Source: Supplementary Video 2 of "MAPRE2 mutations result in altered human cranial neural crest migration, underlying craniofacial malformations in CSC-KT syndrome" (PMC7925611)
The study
The authors make human induced pluripotent stem cell lines with disease-associated mutations in MAPRE2, a microtubule plus-end binding protein, plus matched controls. They differentiate them into cranial neural crest cells and test their migration and focal adhesions in culture, and their behaviour after transplantation into chicken embryos.

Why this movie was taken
It is part of the in vitro scratch assay. A monolayer on Matrigel was transfected with mRNA for mClover3 (green, free in the cytosol, so it fills the cell) and H2B-mCherry2 (nuclei), then scratched with a pipette tip the next day. This file shows only a green channel, taken to be mClover3. The cells are probably the BJ1 wild-type line, as in the figure that cites the movies, but the caption does not give the genotype. Single panel, Operetta microscope; imaging began 3 h after scratching, one image every 10 min for 24 h (145 frames). No printed clock or scale bar.

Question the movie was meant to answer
How do the cells on either side of the scratch, and the scratched area itself, change over 24 h?

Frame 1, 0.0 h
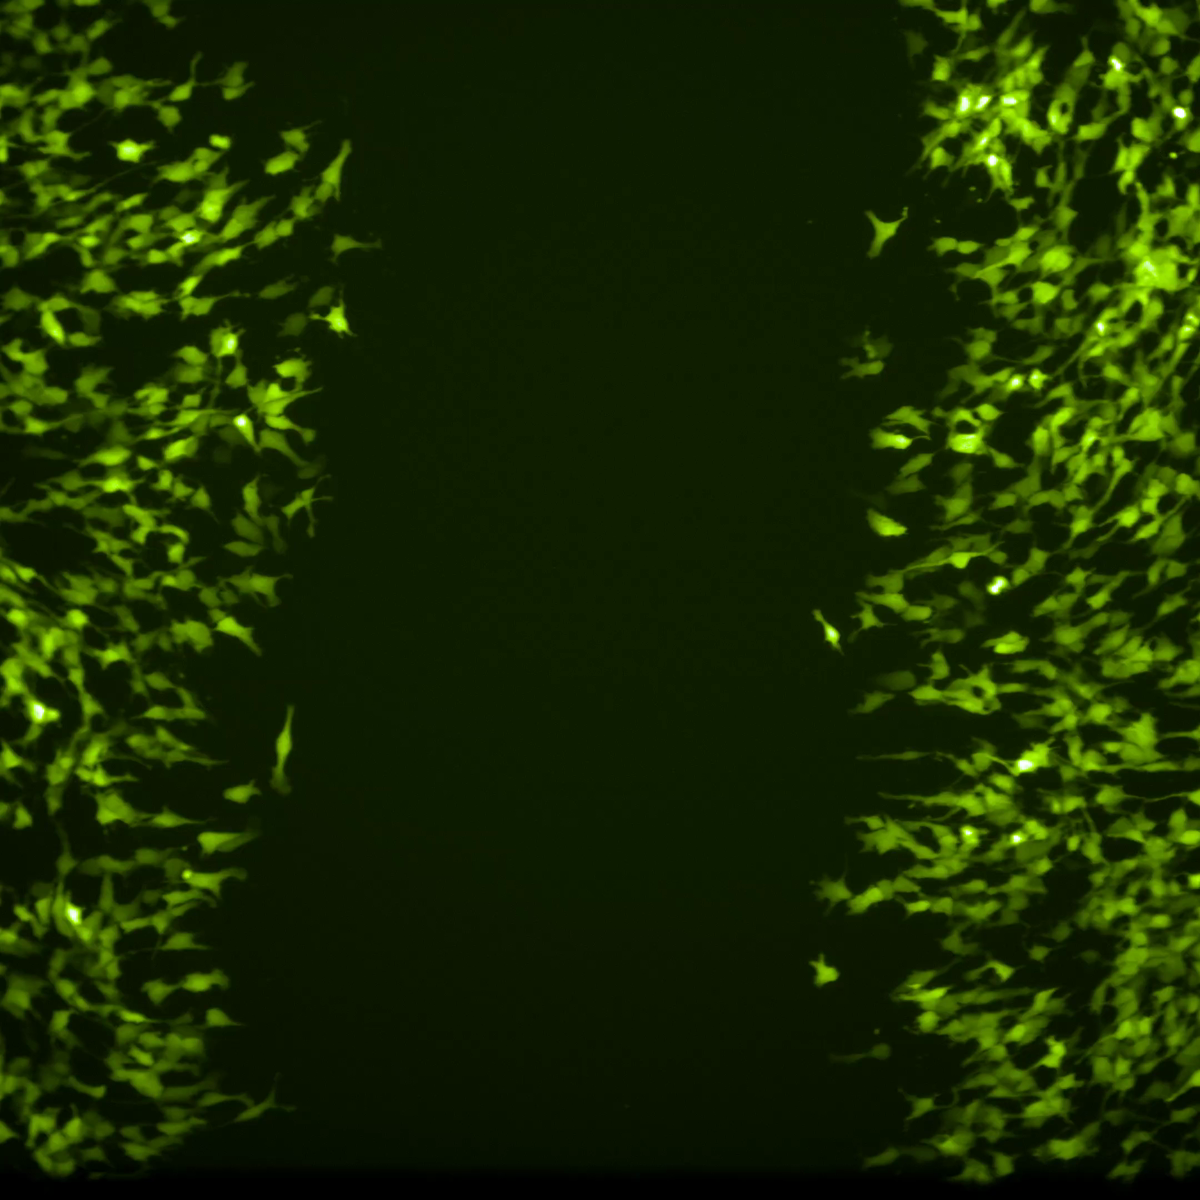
These are human iPSC-derived cranial neural crest cells, the migratory population that in the embryo leaves the dorsal neural tube and builds much of the face. They are mesenchymal: each cell crawls by pushing out an actin-driven protrusion, gripping the matrix through integrin-based focal adhesions and releasing them at the rear. In other cell types, microtubules help polarise this cycle and turn adhesions over, which is why a plus-end binding protein such as MAPRE2 could matter here. The scratch gives the cells free space, so the assay tests how fast and how directionally they invade it. Contact inhibition of locomotion, known in neural crest, should bias edge cells outward.

Three hours after wounding, the gap is still open and essentially free of labelled cells, while the edges already look responsive. Many front cells, especially along the lower half of both margins, are spindle-shaped and extend tapered processes into the gap, whereas cells farther back are packed and less uniformly oriented. The fronts are loose and ragged, and a few cells sit alone ahead of them, either early leavers or survivors of the scratch. Cytosolic mClover3 varies between cells, probably reflecting uneven mRNA uptake and cell thickness; the brightest compact cells may be rounded for division or dying.

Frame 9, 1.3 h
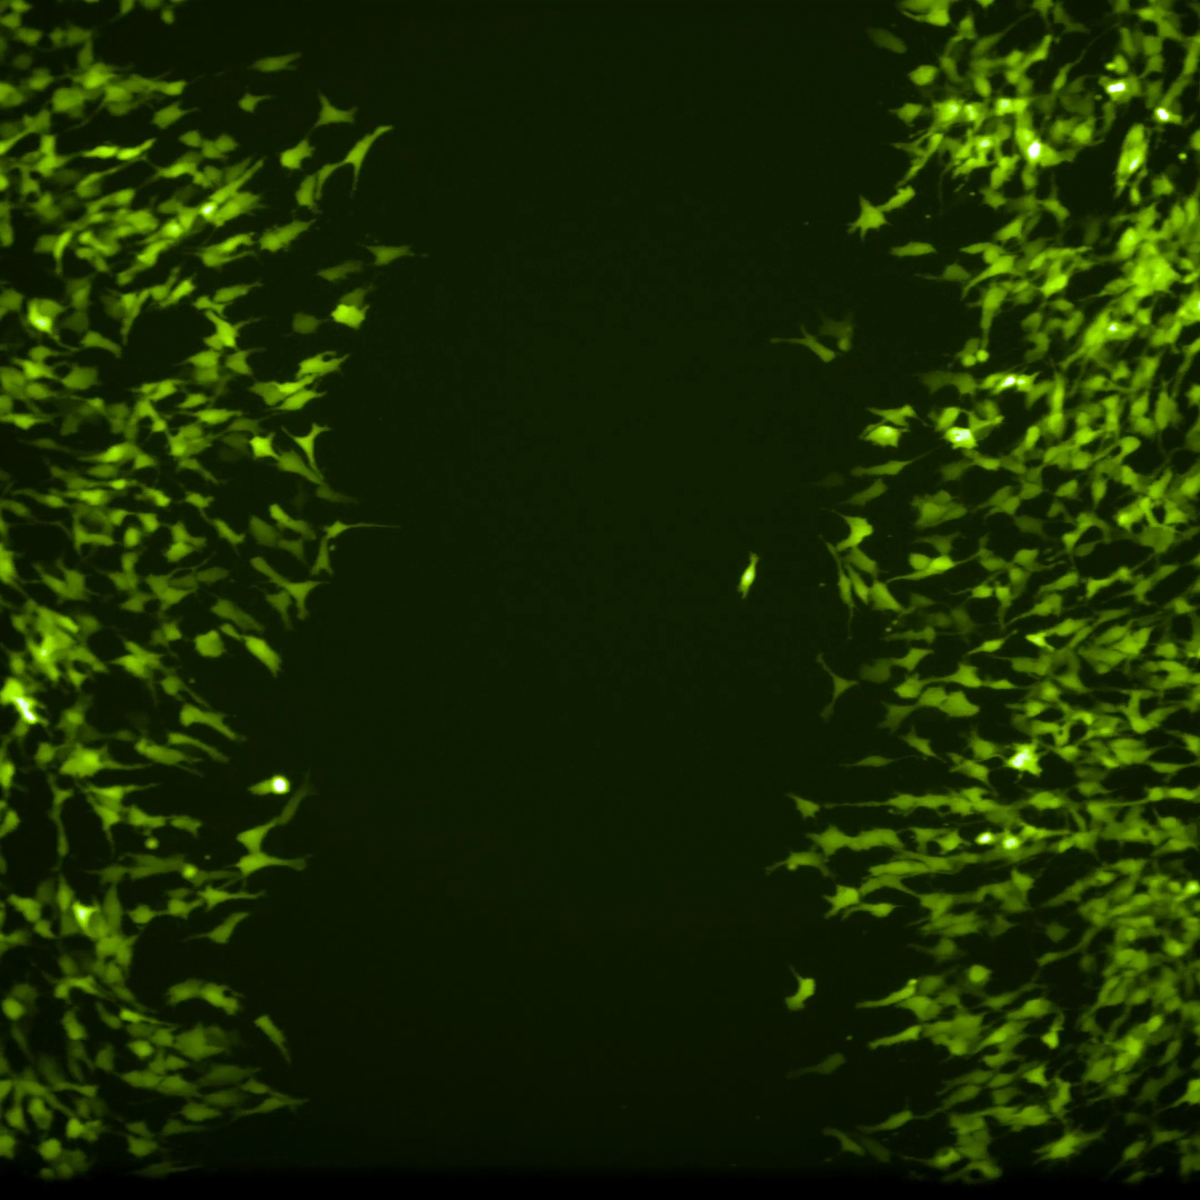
Both margins are now invading the gap, unevenly: most stretches gain about half a cell length in 1.3 h, and the foremost cells at the upper right hardly move. That is mainly crawling, since proliferation could hardly move a front so far so quickly. The cells advance as a loose mesenchymal front: in the lower half of the right margin they line up perpendicular to the wound and follow one another in streams, probably because crowding behind favours protrusion into free space.

One cell ahead of this margin shows the crawling cycle. It stretches a process into the gap, shortens into a compact body as it leaves its neighbours, then re-elongates nearly parallel to the wound. Rear release probably allowed the advance, and without neighbours to bias it, its polarity may wander.

Within the upper left layer, a bright cell rounds up, becomes a short doublet by 0.8 h and gives way to two elongated daughters by about 1.2 h, so it divided. Another has just rounded at the lower left edge; its fate is unclear.

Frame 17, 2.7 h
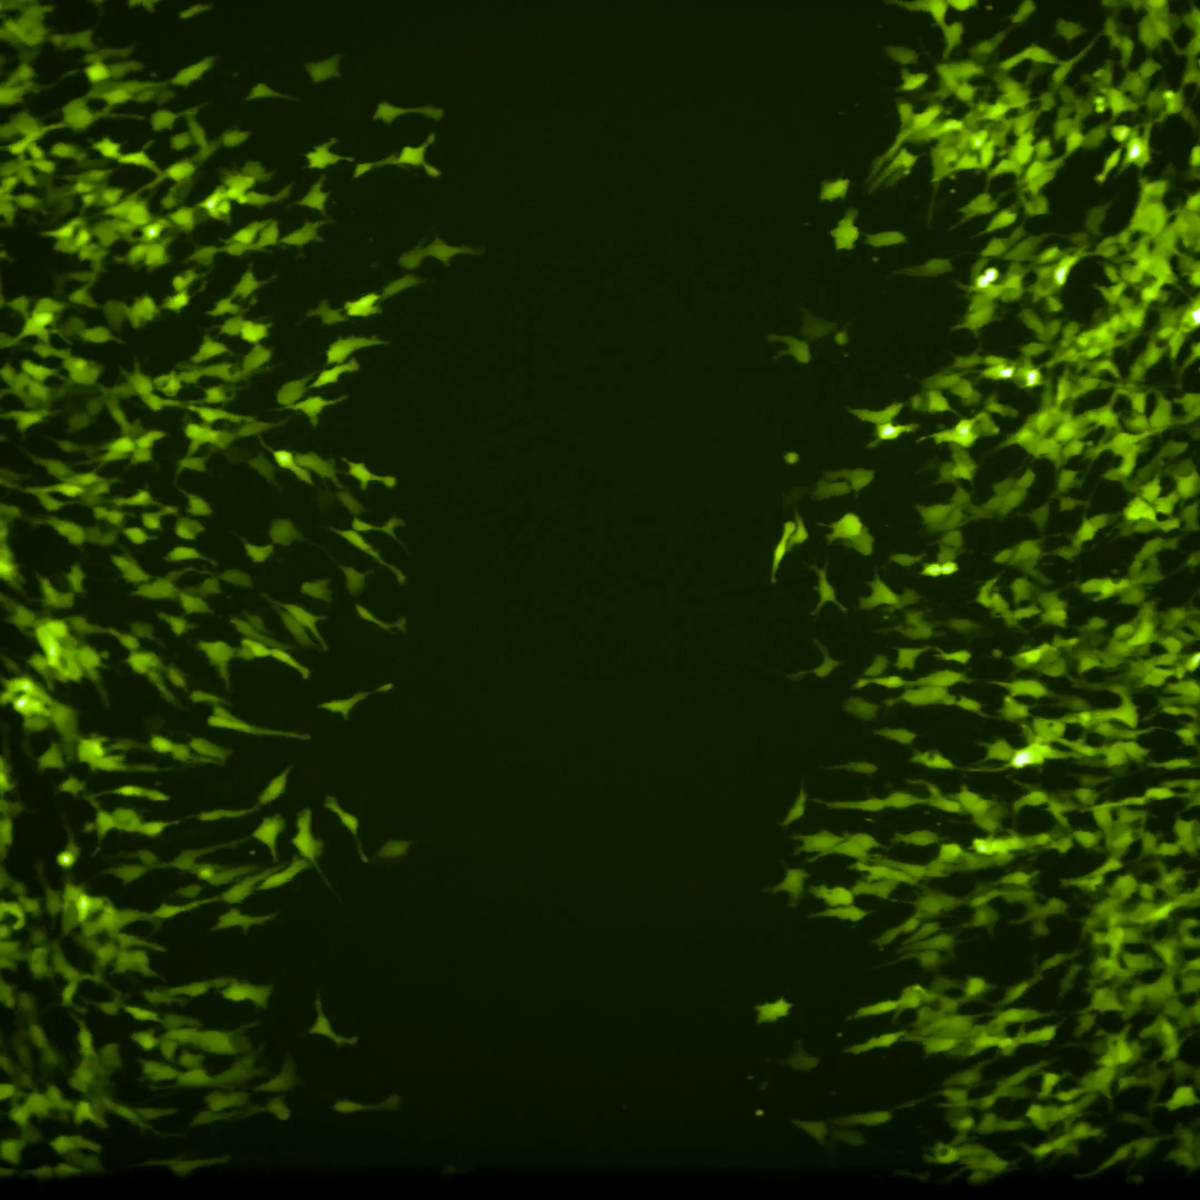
The fronts are now advancing unequally: the left margin gains most and loosens into separate leaders that move out by roughly a cell length, while the right front gains only about two-thirds as much ground. Because the right layer is denser, crowding alone does not set the speed; the left cells may convert protrusion into net movement better because they have room to detach.

At the upper right edge, three cells touch and then part, compatible with contact inhibition of locomotion, although one encounter cannot prove it. The lone cell drifts back toward its margin, and by 2.7 h a neighbour that has reached out from that margin lies against it. Wandering polarity could explain the return, but attraction could contribute: *Xenopus* neural crest cells co-attract through C3a (PMC3272547).

Division proceeds alongside migration. The rounded lower-left edge cell, unresolved earlier, forms a doublet and is replaced by spread cells, so it divided. Another left-edge cell does the same, and in the right layer a spindle-shaped cell rounds, then forms a doublet by 2.7 h. Mitotic cells probably loosen their adhesions, pausing migration briefly before the daughters re-spread.

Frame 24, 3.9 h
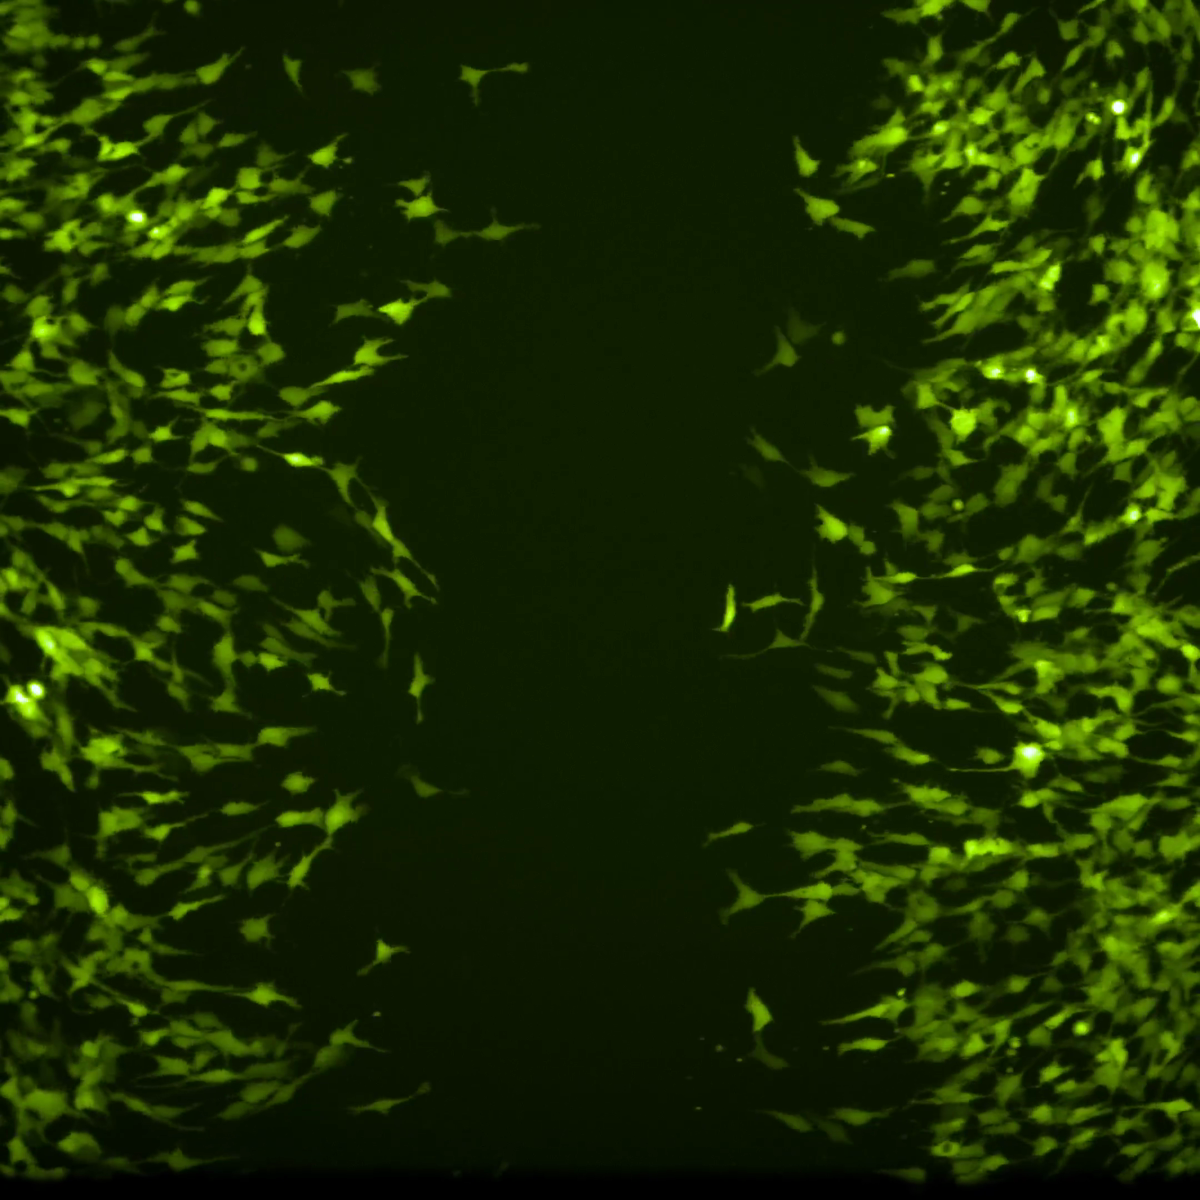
Both fronts are still invading, and the right margin now gains more than the left: leaders pull out of its lower streams, one linked to a follower by a thin process. The denser side can therefore move as fast as the looser one, so density is not a fixed brake.

Beyond the edge, cells stay motile but steer less consistently. One lower-left leader travels mainly along the wound after parting from a neighbour that heads the opposite way, consistent with contact inhibition. Yet the upper-right trio meets again and advances as a loose group, so repulsion is probably balanced by attraction or brief adhesion.

The two touching cells ahead of the right margin separate into two spindles by 2.9 h. The brighter moves into the gap, compacts at 3.4 h and re-elongates parallel to the wound, repeating the crawling cycle.

The right-layer doublet spreads into elongated cells soon after 2.7 h, supporting mitosis and suggesting a brief migratory pause.

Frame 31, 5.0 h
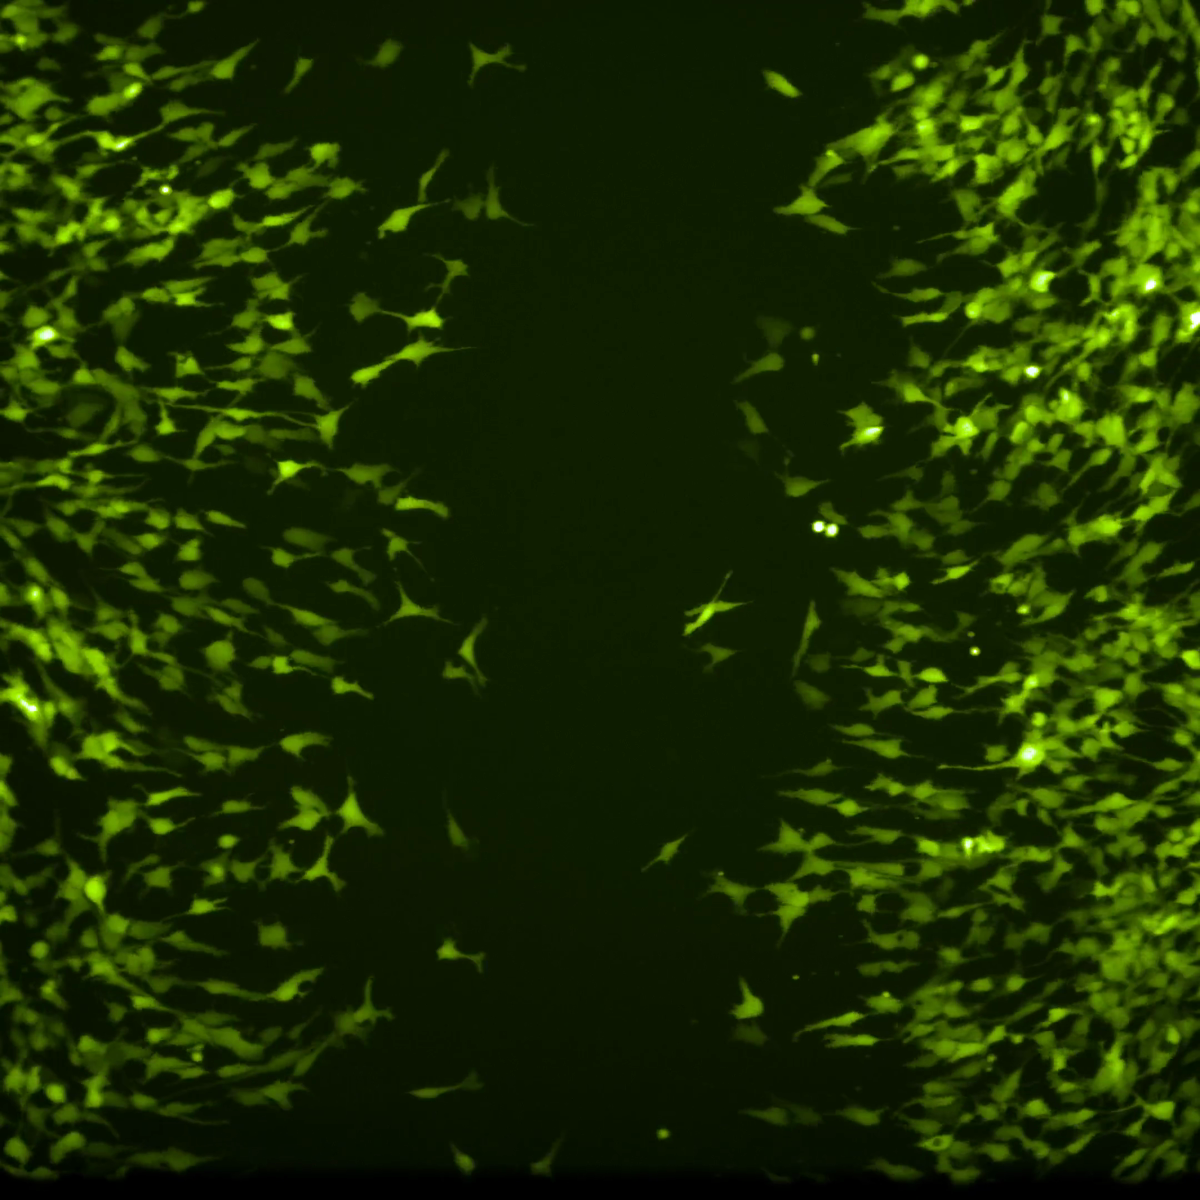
The neural crest cells keep narrowing the gap, now mostly as separate explorers. Along the middle of the left margin, cells strung end to end along the wound edge break contact within about half an hour, and by 5.0 h several point processes into open space. Contact inhibition could explain this, since cells touching at both ends have only the gap side free for protrusion. Below them, isolated leaders advance from both margins.

Contacts have no single outcome. In the upper-right trio, the foremost cell leaves along the wound while the other two stay close to the margin. By contrast, the lone bright spindle is met by its neighbour, and by 5.0 h the two form a cross with little net advance. Repulsion is therefore not obligatory, and co-attraction or brief adhesion remains possible.

At the right front, a spread cell has rounded by 4.7 h and forms two bright, round bodies by 5.0 h, probably mitosis; re-spreading would confirm it.

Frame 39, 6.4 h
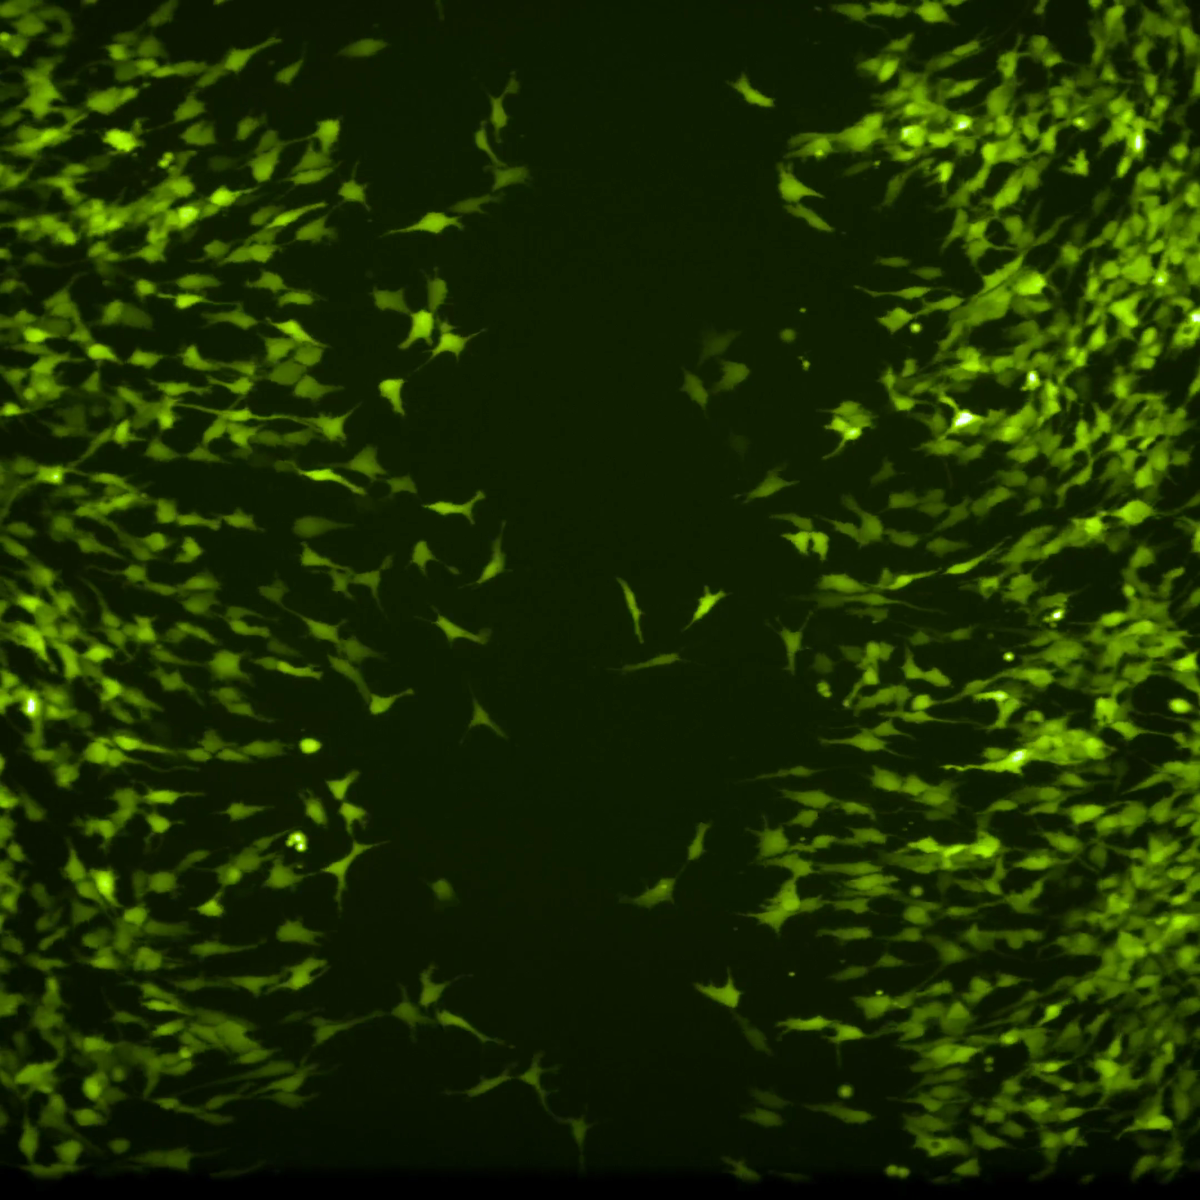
The invasion is now uneven. The left leaders mostly rearrange sideways, while several right-hand cells still gain ground. Along the upper left front, separate explorers meet and line up as a touching chain parallel to the wound, and just below them four cells gather into a cluster. Neither group's foremost cells get much farther into the gap. Each cell is probably still cycling its protrusions and adhesions, but new contacts and wandering polarity turn motility into little net progress.

Ahead of the right margin, the crossed pair comes apart by 5.9 h. One partner moves into the gap as a spindle and the bright cell stays nearly in place, so that contact was a temporary hold, compatible with delayed contact inhibition. The dim trio above them advances together.

The round doublet at the right front re-spreads within about 15 min, supporting mitosis; its daughters remain close neighbours at 6.4 h. At the lower left edge, another bright cell rounds by 5.9 h and is replaced by two spread cells, probably a division. A bright, lobed neighbour has not re-spread and could be dividing or dying.

